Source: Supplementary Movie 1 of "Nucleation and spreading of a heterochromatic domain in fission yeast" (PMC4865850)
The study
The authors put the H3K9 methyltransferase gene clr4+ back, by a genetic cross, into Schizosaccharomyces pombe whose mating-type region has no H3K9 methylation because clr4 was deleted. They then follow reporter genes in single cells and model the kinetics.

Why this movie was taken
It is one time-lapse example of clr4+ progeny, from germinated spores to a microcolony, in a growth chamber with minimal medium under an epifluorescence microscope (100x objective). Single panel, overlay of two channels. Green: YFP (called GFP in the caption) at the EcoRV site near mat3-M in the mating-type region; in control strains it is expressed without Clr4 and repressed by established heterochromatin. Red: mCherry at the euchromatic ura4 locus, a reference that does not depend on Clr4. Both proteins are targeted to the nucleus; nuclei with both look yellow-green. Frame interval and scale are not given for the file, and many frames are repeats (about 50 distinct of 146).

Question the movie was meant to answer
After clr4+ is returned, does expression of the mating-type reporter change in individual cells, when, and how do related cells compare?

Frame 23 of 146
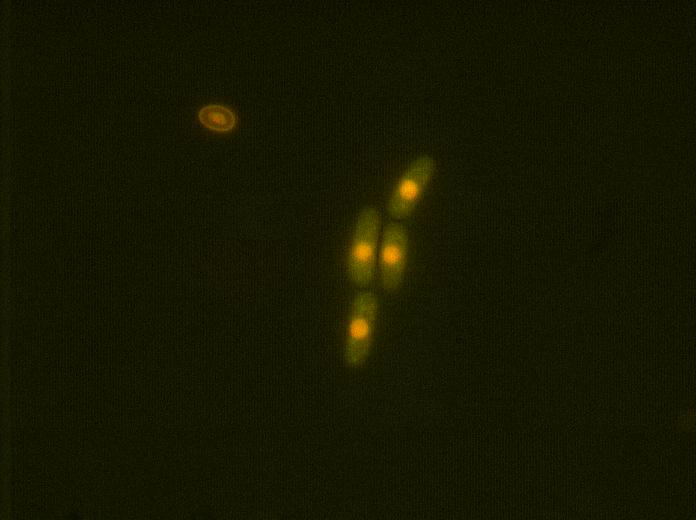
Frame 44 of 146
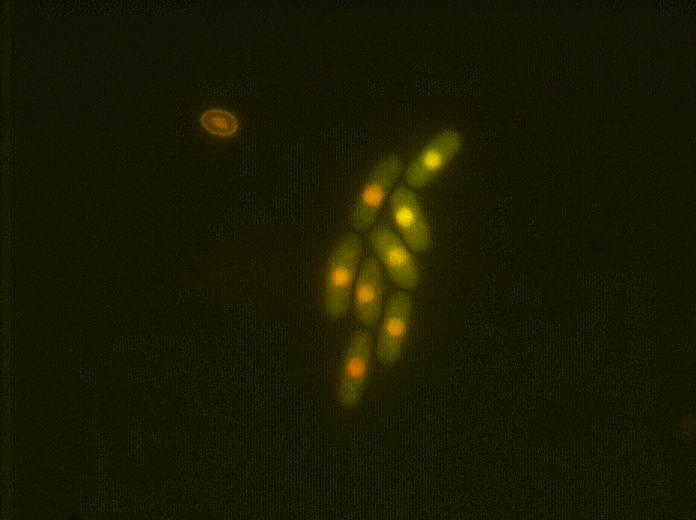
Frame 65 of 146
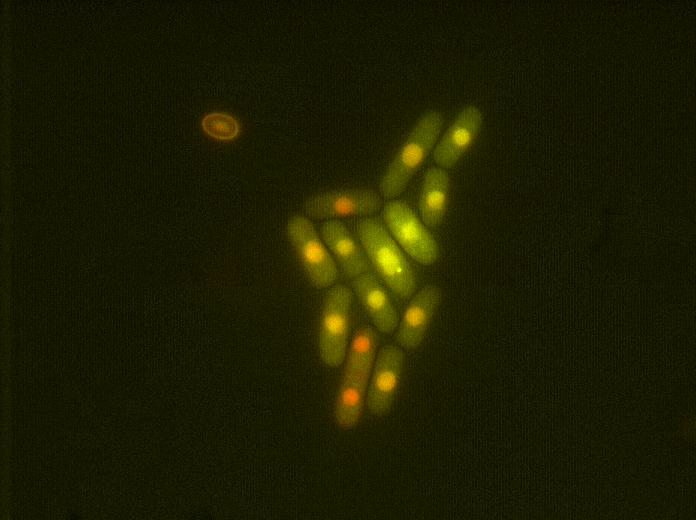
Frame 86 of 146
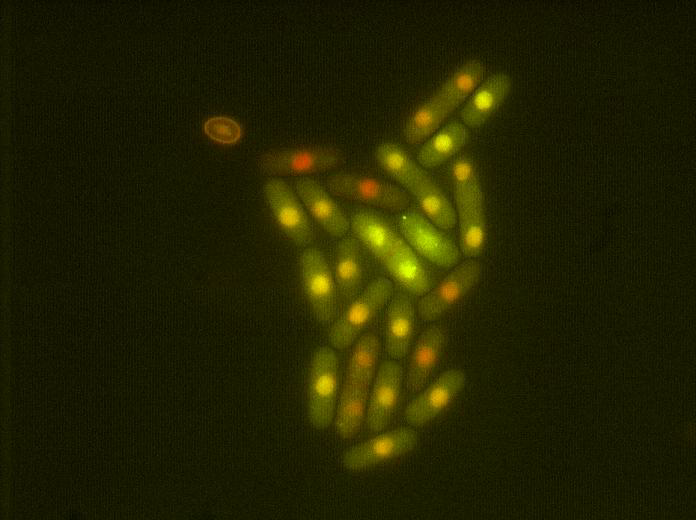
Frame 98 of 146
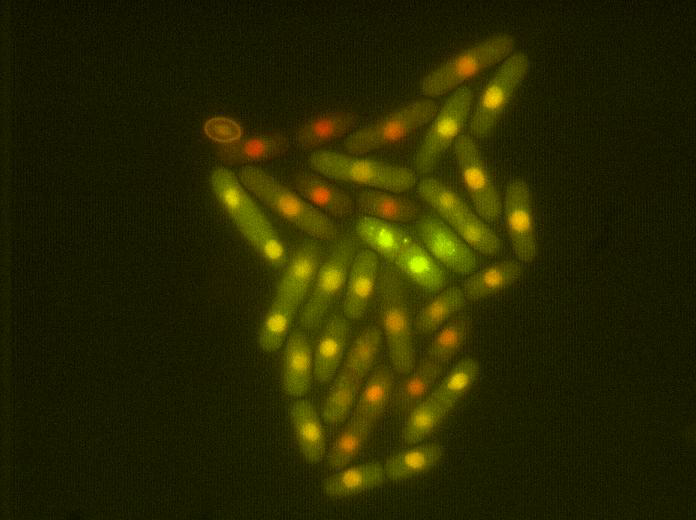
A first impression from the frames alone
A mother with intermediate YFP gives one daughter that goes silent and one that regains YFP. Seen: at frames 50-54 the mother and both new nuclei are dim and mCherry-leaning. By frames 65-71 one daughter is clearly YFP-poor and founds the first durable silent clone, while her sister becomes YFP-positive. Established: a haploid carries one mat locus, but S. pombe spends most of its cycle in G2 with two replicated copies. Inference: an intermediate G2 cell could hold one silenced and one open sister chromatid, and mitosis would then sort them into opposite daughters. This would make establishment an event on a single chromatid, and some intermediate YFP levels would precede a split in fate rather than represent a graded chromatin state. An unstable, partly repressed state resolving by chance in each daughter is the main alternative.

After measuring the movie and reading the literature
Two sisters split in silencing; cause unresolved
In one yeast colony, a cell with middling reporter levels gave two daughters that started alike and then parted, one going silent and one staying on, but the movie cannot tell whether the choice was already made in the mother.

The cause of this split was not tested: no frame shows the locus, its transcription or its two G2 copies, and there is one colony with a stable reporter. What is seen is one mother whose two daughters part.

I measured YFP against the euchromatic mCherry in the single-channel movies of the same field. The upper-left mother kept a steady ratio of 0.46-0.52. By the end of her cycle she was lower than four of four normal-looking ON cells, so 'intermediate' is fair. She was not fading: at frames 50-54 both colours drop as her nucleus divides. Her daughters match at frames 56-59. Then the upper one climbs to 0.69, and the lower one falls to 0.31 and founds a clone ending near 0.1. The lower daughter's total YFP stays flat while mCherry almost doubles: she stopped making YFP at, or soon after, birth. An earlier cell at the bottom went low first but did not visibly divide.

Was the mother half silenced? Her inferred production rate, 0.45, is half that of the most active cells measured. But her sister's is 0.50 and both of the sister's daughters stayed ON, so one of two such mothers split; the intervals overlap widely. Counted by eye, sisters differed for 4 of 10 low or intermediate mothers and 1 of 7 ordinary ones; leaving out three that may have been off already, 4 of 7. That leans toward the first reader's idea, but the numbers are small, chosen afterwards and sensitive to the cut-off. Some of those daughters parted late, and one low mother gave two daughters that recovered, which fits an unstable, partly repressed state better.

The fit to the lower daughter favours shut-off at birth, as sorting predicts, though one later point is above pure dilution and the final fall is steeper than dilution allows. I give a chance event in the daughter about 50%, sorting 25%, an unstable state 20%.

The source paper reports stochastic silencing, clonal inheritance and pedigree tracing, and shows this colony in Figure 3; I found no sister comparison, with Figures 2, 4 and 5 also viewed. The nearest paper I opened, from 2024, shows sisters that start alike and diverge at the same reporter site, and proposes one silenced and one open chromatid, for loss of silencing in mutants. Only its extension to gain of silencing in wild type would be new, and one event cannot establish it.

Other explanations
1. Sister-chromatid sorting (one silenced and one open G2 copy), about 25%. For: M is intermediate with about half the rate of Bs and d1; d1 and d2 are alike at f56-59, then part; d2's production stops near birth; the 4 of 7 against 1 of 7 count leans this way. Against: L has the same rate with two ON daughters; B/Bs came from a mother typical of her cohort; in 2 of the 4 discordant cases (R, d1's daughter) the daughters parted late, not at birth; no copy-level data.

2. Unstable, partly repressed state resolving separately in each daughter, about 20%. For: d1's daughter fell from 0.88 to 0.56; both of her daughters dipped to about 0.34; one line then recovered (0.51 and 0.55, later 0.69 and 0.79), the other went silent (0.12 and 0.21); one Ra daughter stayed at 0.45-0.58 for a cycle. Against: only a few cells, and M herself was steady.

3. Optical, display or segmentation artefact, under 5% for the split: it is in the raw YFP channel with mCherry present in both, and is inherited. Accepted as the cause of the transient dimming at f50-54 (mitosis or focus; which one is untested).

4. Unequal partition of YFP at division: not supported; ratios were 0.58 and 0.57 at f56, 0.56 and 0.64 at f59.

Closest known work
PMC11383432 (Cell 2024; opened at passages), the nearest: time-lapse microcolonies with an (EcoRV)::mCherry reporter in the fission yeast mating-type region. Both sisters start with signal, one lineage keeps it, the other loses it; the authors explain it by one ON and one OFF chromatid made in S phase and sorted at mitosis. Same: organism, reporter site, pattern, logic. Differs: LOSS of silencing in histone-recycling mutants. Gain of silencing is mentioned without a chromatid analysis in the passages read. Left as new: only the possibility of the same for first establishment in wild type.

PMC7398696 (eLife 2020; opened at passages): budding yeast establishment goes through partly repressed intermediates in individual cells. Differs: species, Sir system, no sister analysis in the passages read.

PMC3699475 (PLoS Biol 2013; opened at passages): budding yeast ON/OFF lineage trees. Differs: maintenance, no chromatid argument found.

PMC6850775 (eLife 2019): seen in search only. Nickels 2021 and Osborne 2009 were seen only as citations and could hold sister data.

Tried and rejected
- Background-subtracted nuclear ratios and whole-cell totals: noisy from neighbour halo, with segmentation or tracking errors at La f62, L f47 and d1 f56; the per-pixel slope was used instead, though the L f47 (0.86) and La f62 (0.31) outliers persist in it.
- Dating d2's shut-off: f53 to about f58 fit similarly. The ratio fell to 0.47 of its f62 value by f71 against 0.72 expected from dilution, so the model is incomplete (turnover, bleaching or mCherry change).
- d2 at f53 (0.67) and f62 (0.57) are above the pure-dilution curve at f62 (0.47 expected), which speaks for shut-off later than birth; maturation or leftover mRNA could do the same.
- A count of every division was not possible: crowding after f107, two abnormal bright cells, and hand tracing of late lineages.
- B as a clone: undivided, and its ratio later rises as mCherry falls.
- Positive control: the slope separates long-silent cells (0.04-0.17) from ON cells (about 0.5-1.0).
- An earlier draft said the mother's level was ordinary and did not predict the split; the f50 ranking and the sister counts do not allow that, so it was withdrawn.

